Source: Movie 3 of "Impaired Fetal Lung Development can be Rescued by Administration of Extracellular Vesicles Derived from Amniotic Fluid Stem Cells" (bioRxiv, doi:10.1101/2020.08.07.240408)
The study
The authors collect extracellular vesicles (EVs) by ultracentrifugation from the culture medium of rat amniotic fluid stem cells (AFSCs). They test what these EVs do in several models of underdeveloped fetal lung, including lung explants, organoids and primary lung epithelial cells from fetal rats whose mothers were given nitrofen.

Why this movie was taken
It is part of the live EV-tracking experiments. Small AFSC-EVs (mean size about 140 nm) had their protein cargo fluorescently labelled with Exo-Glow (green) and were given to cultured primary rat fetal lung epithelial cells (isolated at embryonic day 14.5). Blue is the DAPI nuclear stain; the grey background appears to be the transmitted-light image of the cells. A companion movie tracks labelled EV RNA. Single panel; no clock or scale bar is visible in the two frames checked, and frame interval, total duration and scale are not stated. Whether these particular cells were nitrofen-exposed or control is not stated.

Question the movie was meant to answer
Where is the green-labelled EV protein relative to the lung epithelial cells, and does its position or amount change over time?

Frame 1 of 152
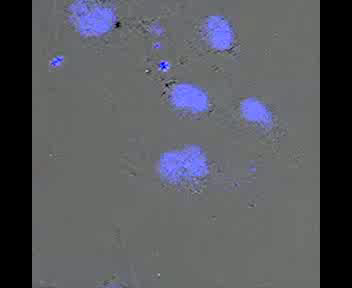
Primary fetal rat lung epithelial cells are being offered small vesicles released by amniotic fluid stem cells, and at this first time point they hold no store of Exo-Glow-labelled EV protein; only a few isolated pale specks, with no clear label colour, lie around them. In the intact lung, such cells line the branching airways and later form alveolar epithelium; here they lie spread and sparse, with several DAPI-stained nuclei separated by thin cytoplasm that barely shows in transmitted light. Granular material beside some nuclei probably marks the thicker, organelle-rich perinuclear cytoplasm. One broad, notched nuclear profile could be two touching nuclei or a single lobed one. A few small, intensely DAPI-positive bodies are probably condensed remnants of dead cells, though debris is possible.

In other cells, EVs bind surface integrins, tetraspanins and proteoglycans, then enter mainly by endocytosis, or sometimes fuse with membrane; endocytosed cargo passes through early endosomes and may be degraded in lysosomes, recycled or released into the cytosol (PMC9101098). The experiment asks whether EV protein reaches these cells and where it goes. Vesicles of about 140 nm are smaller than the diffraction limit, so sparse ones could already be present yet too dim to detect. Signal over a cell would also not, by itself, separate surface binding from uptake.

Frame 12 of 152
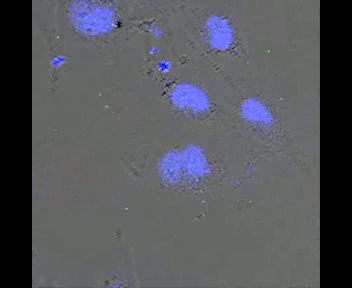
The epithelial cells still show no build-up of EV protein; what has become visible is probably particulate material moving through the medium around them. Tiny pale specks, a few faintly greenish, turn up over the cells and in the cell-free spaces, and most cannot be followed from one frame to the next, although a few seem to shift only a short way. That turnover fits particles diffusing in and out of focus rather than cargo held at a membrane or inside an endosome. Some may be Exo-Glow-labelled EVs or clumps of them, since a single 140 nm vesicle would be dim, but their weak colour leaves unlabelled debris equally possible.

The nuclei keep their shape and relative positions, so the cells are attached and not visibly migrating or dividing. One small DAPI-positive body has shifted and turned slightly relative to its neighbours, as a loosely held dead-cell fragment would.

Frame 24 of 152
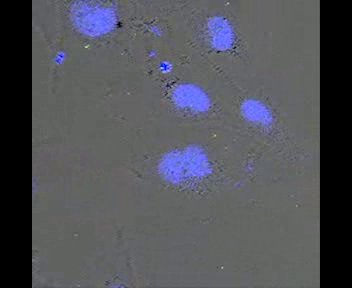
The epithelial cells have still not visibly retained any labelled EV protein. Specks keep appearing near nuclei and in the spaces between cells, but none holds its place long enough to suggest docking. A faintly greenish one now lies beside the large rounded nucleus, and another lies between the notched nucleus and its neighbours, but similar specks seen near these cells earlier in the interval had gone.

Diffusion probably explains this: a free 140 nm vesicle in watery medium moves a few micrometres in a second, so it would meet cells often and leave again unless a surface receptor or proteoglycan held it. The limiting step may therefore be capture rather than delivery, although single bound or internalised vesicles could be too dim to see.

The nuclei and the perinuclear granules remain in place, while the small DAPI-positive body beyond the large nucleus has turned further, supporting its reading as loosely attached dead-cell material.

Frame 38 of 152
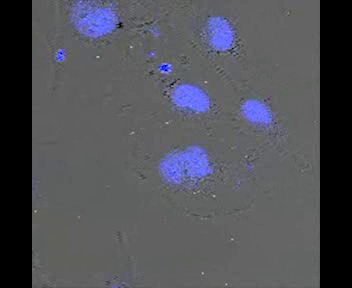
The epithelial cells still have not built up labelled EV protein, but the preparation around them is now clearly fluorescent and some particles linger near a cell surface. Around frame 35 an intense Exo-Glow-positive particle passes beyond the elongated nucleus and is gone by frame 38, the first one coloured strongly enough to be identified as labelled EVs or a clump of them. A paler speck stays beside the notched nucleus, on the side facing the middle oval nucleus, from about frame 24 to 31, shifting only part of a nuclear length. Another spot on that nucleus's opposite side carries a speck at about frames 30 to 33, and by frame 38 two others lie close by.

Brief tethering to surface receptors or proteoglycans would give such short stays, but so would slow diffusion of clumps close to the membrane, or different particles passing the same spot. Nothing yet shows stable capture or uptake.

Around the notched nucleus, a curved boundary has become more continuous in transmitted light without advancing. It is probably the cell's thin margin, thickened by a fold or ruffle, although a small focus change could also reveal it. If it is the margin, the nearby specks lie over this cell's cytoplasm rather than in a gap, though possibly above it.

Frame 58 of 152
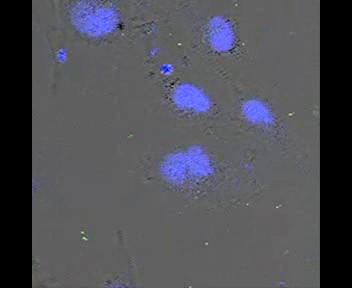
The EV preparation is now regularly detectable around the epithelial cells, but the cells themselves still hold no lasting store of EV protein. From about frame 48 several particles show distinct Exo-Glow signal, as the single one near frame 35 did, which strengthens their identification as labelled EVs or EV clumps. Free dye aggregates remain possible.

The brightest lies well away from any nucleus, and its site stays lit in nearly every frame from 49 to 58, shifting only slightly. It is moving too little for free diffusion; it is probably a heavier clump, or one held by the culture surface or by a thin, unseen cell margin. A second particle sits beside it at frame 58, so the pair may be two particles that meet rather than one object. By contrast, a labelled doublet beyond the upright oval nucleus changes place at each step from frame 53 to 56, as free material would. Specks near the nuclei still come and go, so perinuclear uptake is not supported.

The curved boundary beside the notched nucleus sharpens again around frames 48 to 53, then fades and breaks up, so its clear phases were passing ruffles or focus changes rather than lasting reinforcement of the cell edge. The nuclei stay in place.

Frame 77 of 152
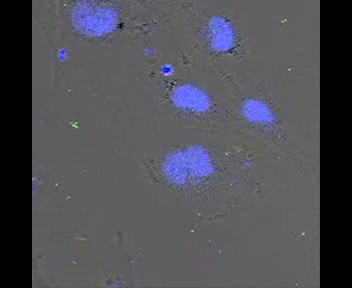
A labelled particle is now held near one of the epithelial cells, the clearest sign so far of EV material being retained. It arrives at frames 60 to 61, about one and a half nuclear lengths from the upright oval nucleus, settles within a few frames and then keeps the same position and paired shape through frame 77. Free diffusion would have carried it off, so it is probably tethered, either to that cell's thin spread cytoplasm or to the culture surface. It has not moved toward the nucleus, and uptake remains unproven.

The earlier bright site, far from any nucleus, also stays lit in most frames, though it dims at some, so retention does not require a nearby cell body and may partly be sticking to the dish. Other contacts are brief: labelled specks flank the upright oval nucleus around frames 61 to 65, then are gone. A new bright clump travels far between frames 73 and 75, as loose material would.

At frames 76 to 77 a faint pale patch appears less than one nuclear length from the notched nucleus, on the side facing the elongated nucleus. It is barely above background, too weak to call captured EV protein.

The curved boundary near the notched nucleus has reappeared slightly farther out, probably renewed ruffling of the cell margin or a focus change. The nuclei remain in place.

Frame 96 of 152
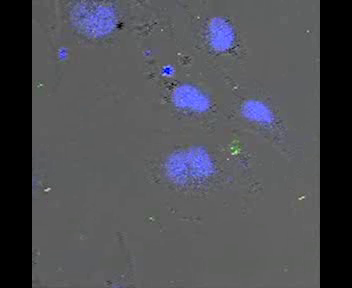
The cell with the notched nucleus now appears to be retaining EV protein, the strongest sign of capture so far. The faint patch first seen at frames 76 to 77 turns distinctly Exo-Glow-positive at frame 78, less than one nuclear length from that nucleus on the side facing the elongated nucleus. It brightens in place over the next few frames, about doubling from 78 to 81, then climbs more slowly by about another 40 per cent to frame 96, while other labelled particles come and go.

It sits at the edge of a granular patch that probably marks organelle-rich cytoplasm, so it is probably on or inside this cell, although the neighbour's thin margin could reach there. No bright particle is seen arriving sideways. The build-up in place could mean a clump settling down into focus, many dim EVs joining at one site, or endocytosed cargo gathering in endosomes. Without a membrane or endosome marker, binding and uptake cannot be separated.

The particle held beyond the upright oval nucleus persists, sometimes faintly, through frame 95 but is not detected at frame 96, so its tethering may have been reversible, unless it merely dimmed or left focus. The nuclei do not visibly migrate, although the notched one has crept slightly toward the cluster since the start.

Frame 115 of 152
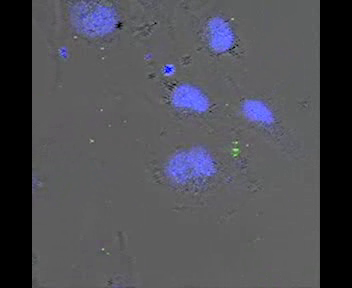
The EV protein captured beside the notched nucleus is being retained but is no longer building up. The Exo-Glow cluster is present in every frame from 96 to 115 and its total signal fluctuates without a trend, while labelled particles elsewhere appear and vanish. Such persistence makes a clump merely drifting through focus unlikely and strengthens the case for attachment or uptake.

Within it, the signal goes from a broad patch to a narrower row of distinct puncta whose arrangement keeps changing slightly. Cargo spread over several jostling endosomes would do this, but so would a flexible EV clump on the membrane, or small focus shifts. The cluster has not moved toward the nucleus, so this gives no sign of directed transport inward. A fainter spot on its nuclear side, seen around frames 105 and 109, is then lost, so it is not evidence of lasting addition.

The particle beyond the upright oval nucleus, undetected at frame 96, is back at the same place by frame 98 and stays, increasingly faint, through frame 114. Its loss was therefore dimming or a focus change rather than release, and its tethering looks firm. No other cell shows a store comparable to the cluster, so large-scale capture remains rare and local. The nuclei show no visible migration.

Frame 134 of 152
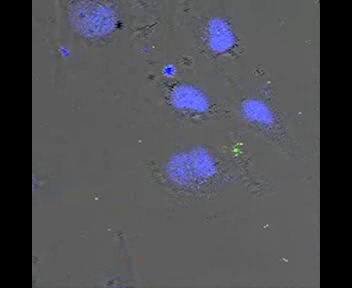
The EV protein beside the notched nucleus stays captured while loose material drifts past it, which makes true anchorage or uptake more likely. A small DAPI-positive body, probably a dead-cell fragment, comes in at frame 124, passes outside the elongated nucleus, and fades to a faint remnant by frame 134, probably as it leaves focus. A granular particle drifts the same general way more slowly, and the labelled specks, though individually erratic, show a slight average drift in that direction too. A gentle flow in the medium would explain this, so EVs probably reach these cells by slow drift as well as by diffusion.

The Exo-Glow cluster holds its place throughout, but by frame 134 its puncta fan out from the earlier row, with the far end shifting slightly away from the nucleus. Endosomes jostling inside the cell or a clump flexing on its surface would both do this. Any gain in label is slight, and no inward transport is evident. The faint particle held beyond the upright oval nucleus keeps its place and paired shape through frame 128, then is lost. A bright clump near that nucleus at frame 121 is gone by frame 125, so it was not captured there.

The notched nucleus has crept toward the cluster by about one-seventh of its length since the start; the other cells stay put.

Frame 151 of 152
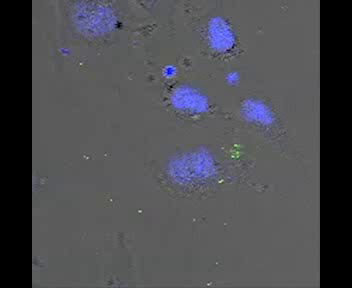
The cell with the notched nucleus still holds its captured EV protein as the movie ends, and the store has grown again. From about frame 138 the Exo-Glow cluster gains signal and spreads sideways, standing roughly a third brighter around frames 140 to 150 than at frame 134. More EVs joining the site, dispersal of a clump over the membrane, or cargo spreading into more endosomes would each fit; so might a focus change. Its puncta keep rearranging without moving toward the nucleus. It looks dimmer at the last frame, but every nucleus softens abruptly at the same moment, so image quality explains this better than degradation or release. Retention is lasting, though binding and uptake remain unresolved.

A new labelled particle lies beside the notched nucleus from frame 148 to 151, shifting slightly, too briefly to count as capture.

The DAPI-positive body that faded by frame 134 brightens again by frame 136, continues on the same course, and comes almost to rest by about frame 140 between the upright oval and elongated nuclei, probably as debris settling or sticking to a cell. A labelled speck touches it at frame 136 and is gone by frame 140.

Overall, stable EV association stays rare: one local store beside a nucleus, with mostly transient encounters elsewhere.

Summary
Stem-cell EVs reach fetal lung epithelial cells through the medium, and lasting association requires capture at a cell surface, possibly followed by endocytosis. Here most encounters were brief. Through about frame 38, faint specks came and went without building up, although one distinctly Exo-Glow-positive particle passed near frame 35. From about frame 48 such particles, probably EVs or EV clumps, were regular, and from then on specks drifted slightly in one direction on average, so gentle flow probably adds to diffusion. Two sites then held signal without growing: one far from any nucleus, lit in most frames from 49 to about 85, and one beyond the upright oval nucleus from frame 61, fading but still in place at 128. At frame 78 a cluster became distinct between the notched and elongated nuclei. It brightened to about frame 96, held level to about 134, then gained roughly another third by frames 140 to 150, while its puncta rearranged without moving toward the nucleus. A clump on the membrane or cargo in endosomes would both fit. The notched nucleus crept toward the cluster's side by about one-sixth of its length, both before and after the cluster appeared. No cell visibly divided or migrated far.

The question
The movie answers this partly. Labelled EV protein is mostly in transient particles around or over the cells, with one large lasting store beside the notched nucleus, probably on or in that cell. Frames 1 and 24 show no such store; frames 78 to 96 show its appearance and growth, frame 115 its persistence, and frames 140 to 150 a second gain. Detectable label therefore increases locally in two steps, while its position hardly changes. The dip at the last frame accompanies an abrupt softening of every nucleus, so it is not evidence of loss. DAPI fades in the notched and large rounded nuclei as the movie runs, so focus or bleaching also changes and the size of the gains is approximate. Cell margins are unclear and there is no membrane marker or optical sectioning, so binding, uptake and even which cell holds the cluster remain unresolved. Free-dye aggregates cannot be excluded without a dye-only control.

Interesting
1. Faint DAPI-positive bodies beside the notched nucleus move closer to it between frames 24 and 115, as the nucleus shifts slightly toward them. They could be engulfed dead-cell DNA, micronuclei, or debris above the cell. I am moderately sure of the approach, unsure of its cause. Lamin and LAMP1 labelling with z-stacks would distinguish these.

2. The EV cluster does not share that approach, although it lies near these bodies. It may be tethered outside, or held in peripheral endosomes not engaged with dynein. Confidence is low. A surface-quenching dye, Rab5/Rab7 markers and dynein inhibition would test this.

3. Only one site grows, although two others hold a particle for long periods and many more particles pass. Cells may differ in receptors or endocytic activity, or one unusually large clump may have stuck and gathered others. In the companion small-EV RNA movie, held spots rise from about two to nine and some lie against nuclei, so a single growing site here may reflect a small field or the protein label. Confidence is low. Many fields, size-filtered EVs, and heparinase or endocytosis inhibitors would test it.

